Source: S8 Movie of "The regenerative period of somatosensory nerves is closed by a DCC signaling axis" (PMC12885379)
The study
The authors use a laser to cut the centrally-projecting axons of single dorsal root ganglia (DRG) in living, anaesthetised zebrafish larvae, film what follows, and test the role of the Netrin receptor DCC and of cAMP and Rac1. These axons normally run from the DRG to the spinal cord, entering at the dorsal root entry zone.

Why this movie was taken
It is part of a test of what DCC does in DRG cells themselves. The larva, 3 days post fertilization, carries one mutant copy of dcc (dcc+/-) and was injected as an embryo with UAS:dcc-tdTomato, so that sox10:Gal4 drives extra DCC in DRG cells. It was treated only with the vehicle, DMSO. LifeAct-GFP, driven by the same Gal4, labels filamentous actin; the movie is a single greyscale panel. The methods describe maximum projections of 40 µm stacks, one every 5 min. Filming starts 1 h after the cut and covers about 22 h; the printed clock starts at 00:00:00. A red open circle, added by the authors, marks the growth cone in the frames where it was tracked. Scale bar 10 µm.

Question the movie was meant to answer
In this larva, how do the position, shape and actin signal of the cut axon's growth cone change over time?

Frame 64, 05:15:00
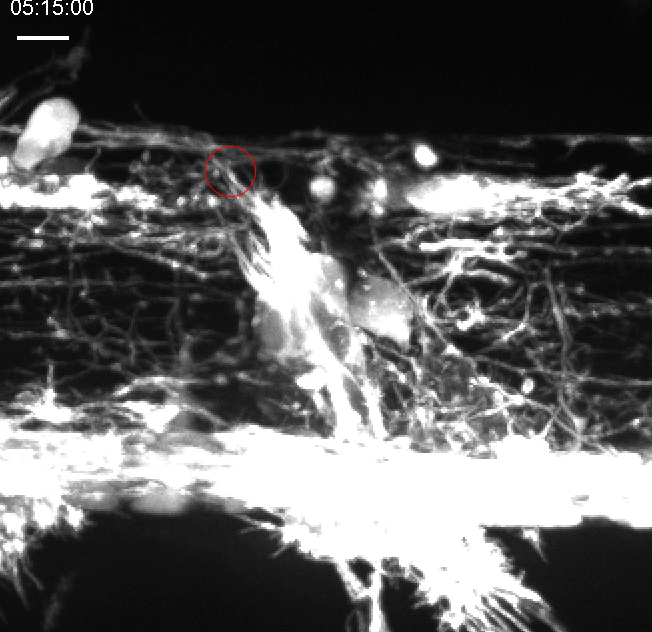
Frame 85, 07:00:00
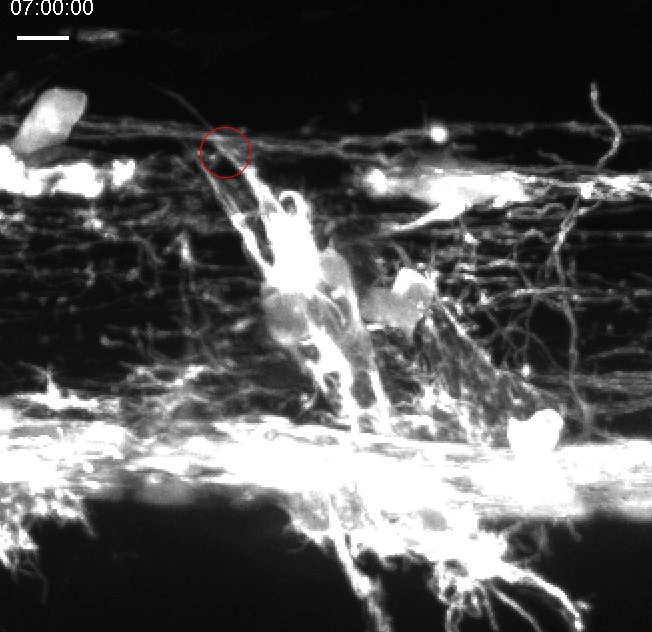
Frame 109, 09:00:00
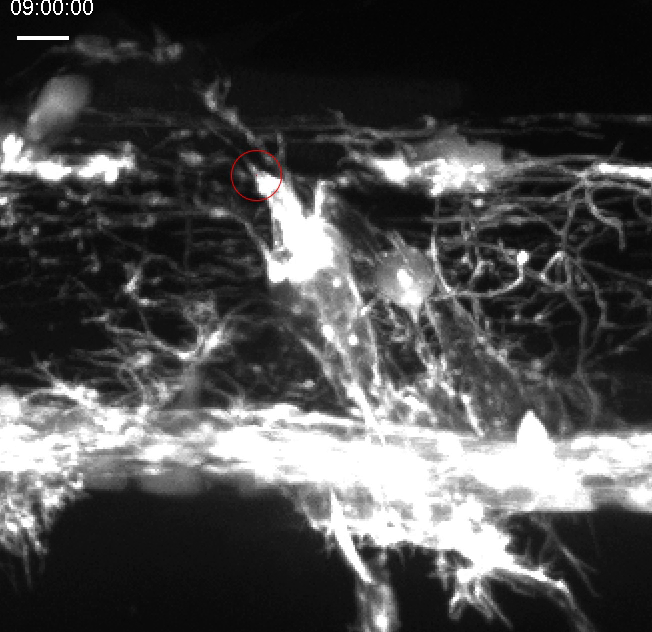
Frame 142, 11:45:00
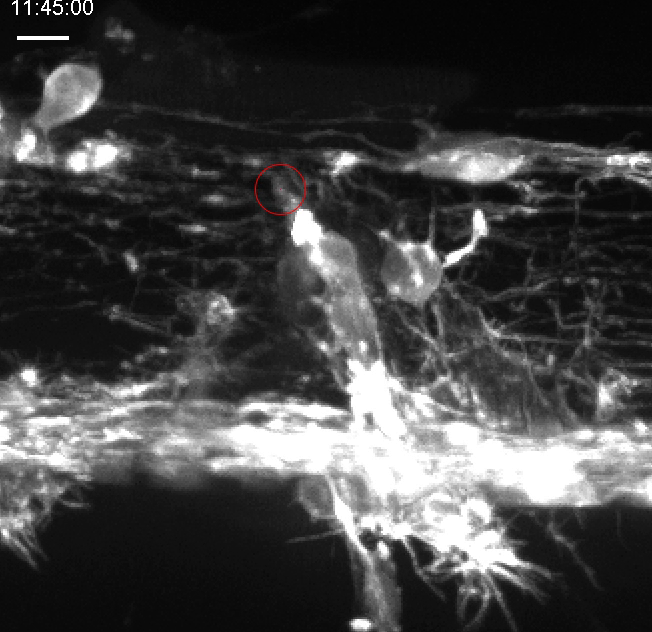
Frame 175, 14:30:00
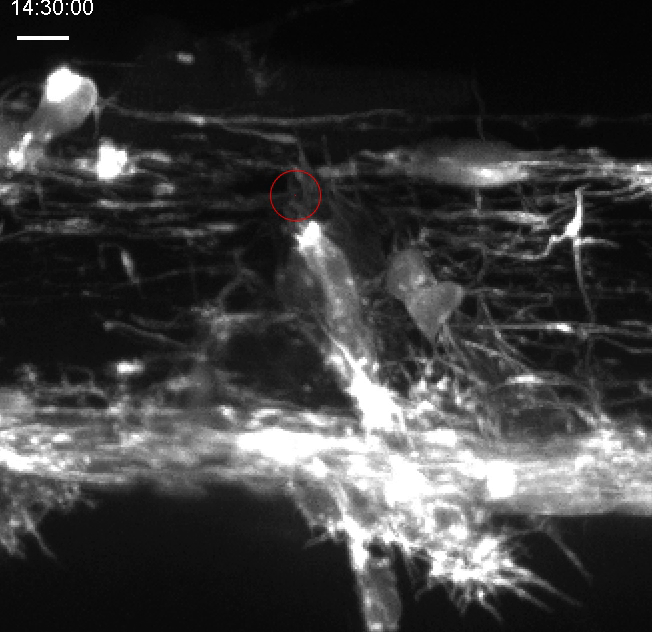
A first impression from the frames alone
The actin surge appears to move from the dorsal pole to the base of the ganglion as the axon collapses. Seen: around 09:00-09:20 the strongest LifeAct sits in the dorsal third. By 10:35 it fills the column, and by 11:10 the middle has dimmed while a clump brightens at the ventral base. That base stays brightest to about 13:05, leaving only a small dorsal cap. The timing follows the last strong reach and the large withdrawal. Inference: this could be a retrograde actin or contractility wave, retracted axon material moving through the soma, or sequential activation of satellite glia. The notes describe a surge and fade but not this direction.

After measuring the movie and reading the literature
Ganglion actin ends at base without downward wave
In one injured zebrafish larva the brightest actin in a sensory ganglion shifts from its top to its base as the cut axon pulls back, but the base begins to brighten before the middle does, so this looks like separate patches brightening and fading rather than a wave travelling down.

The evidence is one ganglion in one larva, in a clipped single-channel projection. Cell type, cause and comparison with an uncut ganglion could not be tested.

The first reader saw the strongest LifeAct at the top of the ganglion before the axon collapsed and at its base afterwards, and asked whether actin had travelled down. The before-and-after is real: dorsal and middle brightness fall about 40% and the base rises about 20% between frames 105-113 and 135-155; the base share climbs from 0.91 to 1.64. No focus step appears in the field.

The travel is not supported. A downward wave must light the middle before the base. Here the lower column reaches half-rise at frames 115-121 and the middle at 121-124. The order survives division by the ventral band and removal of the bins beside it. The same test recovers the right sign for 6 of 6 injected downward waves and 6 of 6 upward ones. The base also starts to rise before the withdrawal, which runs from frame 114 to 123, and it had been as bright at frames 60-97.

I do not replace it with an upward wave. The left half shows no order, never-saturated pixels give +0.56, one threshold gives -0.15, and windows elsewhere in the movie give orders as strong in either direction.

What is seen is a sharp-edged dorsal patch, a separate strand at the base, and two rounded bodies at frames 130-133 that shrink to expose a dim even body. Separate cells or processes changing independently explain this best, and the clipped, dimming display makes the base seem to win. Single bright cells or rings change independently in 3 of 3 other movies examined closely: rings in S4, a dividing rounded cell in S3 and S9. An ordered downward shift was seen in 0 of 3, by eye only.

The driver labels neurons and glia, so glial identity is inference. It fits known behaviour: DRG ensheathing cells tile, divide, re-cover gaps and respond to axon injury. The source paper measures growth-cone LifeAct only; Fig 6A has stills at 8 and 19 hpi but nothing between, and Fig 2 reports glial nuclei, with mock injury behaving like the cut.

Conclusion: a real redistribution in one ganglion, no support for a retrograde wave, and most likely ordinary remodelling of ganglion cells.

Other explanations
1. Downward (retrograde) actin or contractility wave. Needs dorsal, mid, base onset in that order. The test found the reverse, and it detects injected downward waves 6 of 6. For it: left half unordered and +0.56 in never-saturated pixels. About 5%.
2. Retracted axon material moving through the soma. For: dorsal loss coincides with withdrawal at frames 114-123. Against: base and lower column rise first; the body is dim and even at frames 136-142. Not testable without a membrane label. About 5%.
3. Upward spread in one cell from the base. For: climbing strand, negative rho. Against: left half, the >140 threshold, never-saturated pixels, and equally strong order in unrelated windows. About 10%.
4. Display effects (clipping, bleaching, adjacent band). For: strong clipping and dimming. Against: shape changes at frames 119-136; order survives band normalisation. About 10% as the whole cause; certainly a contributor.
5. Cell division in S8 at frames 130-133. For: two round bodies; divisions in S3 and S9. Against: no single round mother or furrow seen. Not settled; a variant of the best explanation.

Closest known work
Nearest: PMC6098834 (opened, passages): zebrafish sox10+ ensheathing cells tile DRG somas, divide with brief partial unensheathment, re-cover gaps at different speeds, and move to the neurite's initiation site after peripheral axon injury. Same: ganglion, age range, 5-min filming, independent cells. Differs: Eos not LifeAct, peripheral not central cut, no DCC. Left as new: only a single LifeAct example around failed re-entry, cell type unproven.
PMC6996490 (opened, passages): sox10:Gal4 LifeAct-GFP after central axotomy at 3 dpf, second retraction to the soma; growth-cone actin measured; no ganglion shift in the passages read.
PMC13538037 (opened, passages): actin waves from soma into neurites of cortical neurons, with neurite retraction; opposite direction, different cells.
PMC5397050 (not opened; listed): glial ensheathment at the DREZ.

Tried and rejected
Lag correlation of high-passed traces: peaks 0.34-0.40, no consistent lag, one at the search limit. Cumulative drift correction: implausible 60 px. Automatic axes in S3, S4, S9: misplaced. Scale-bar measurement failed, so no µm speeds. First positive-control run crashed on an indexing error; corrected in a check. p values from a check dropped because neighbouring bins are not independent. A local z shift of the ganglion cannot be excluded from a projection.

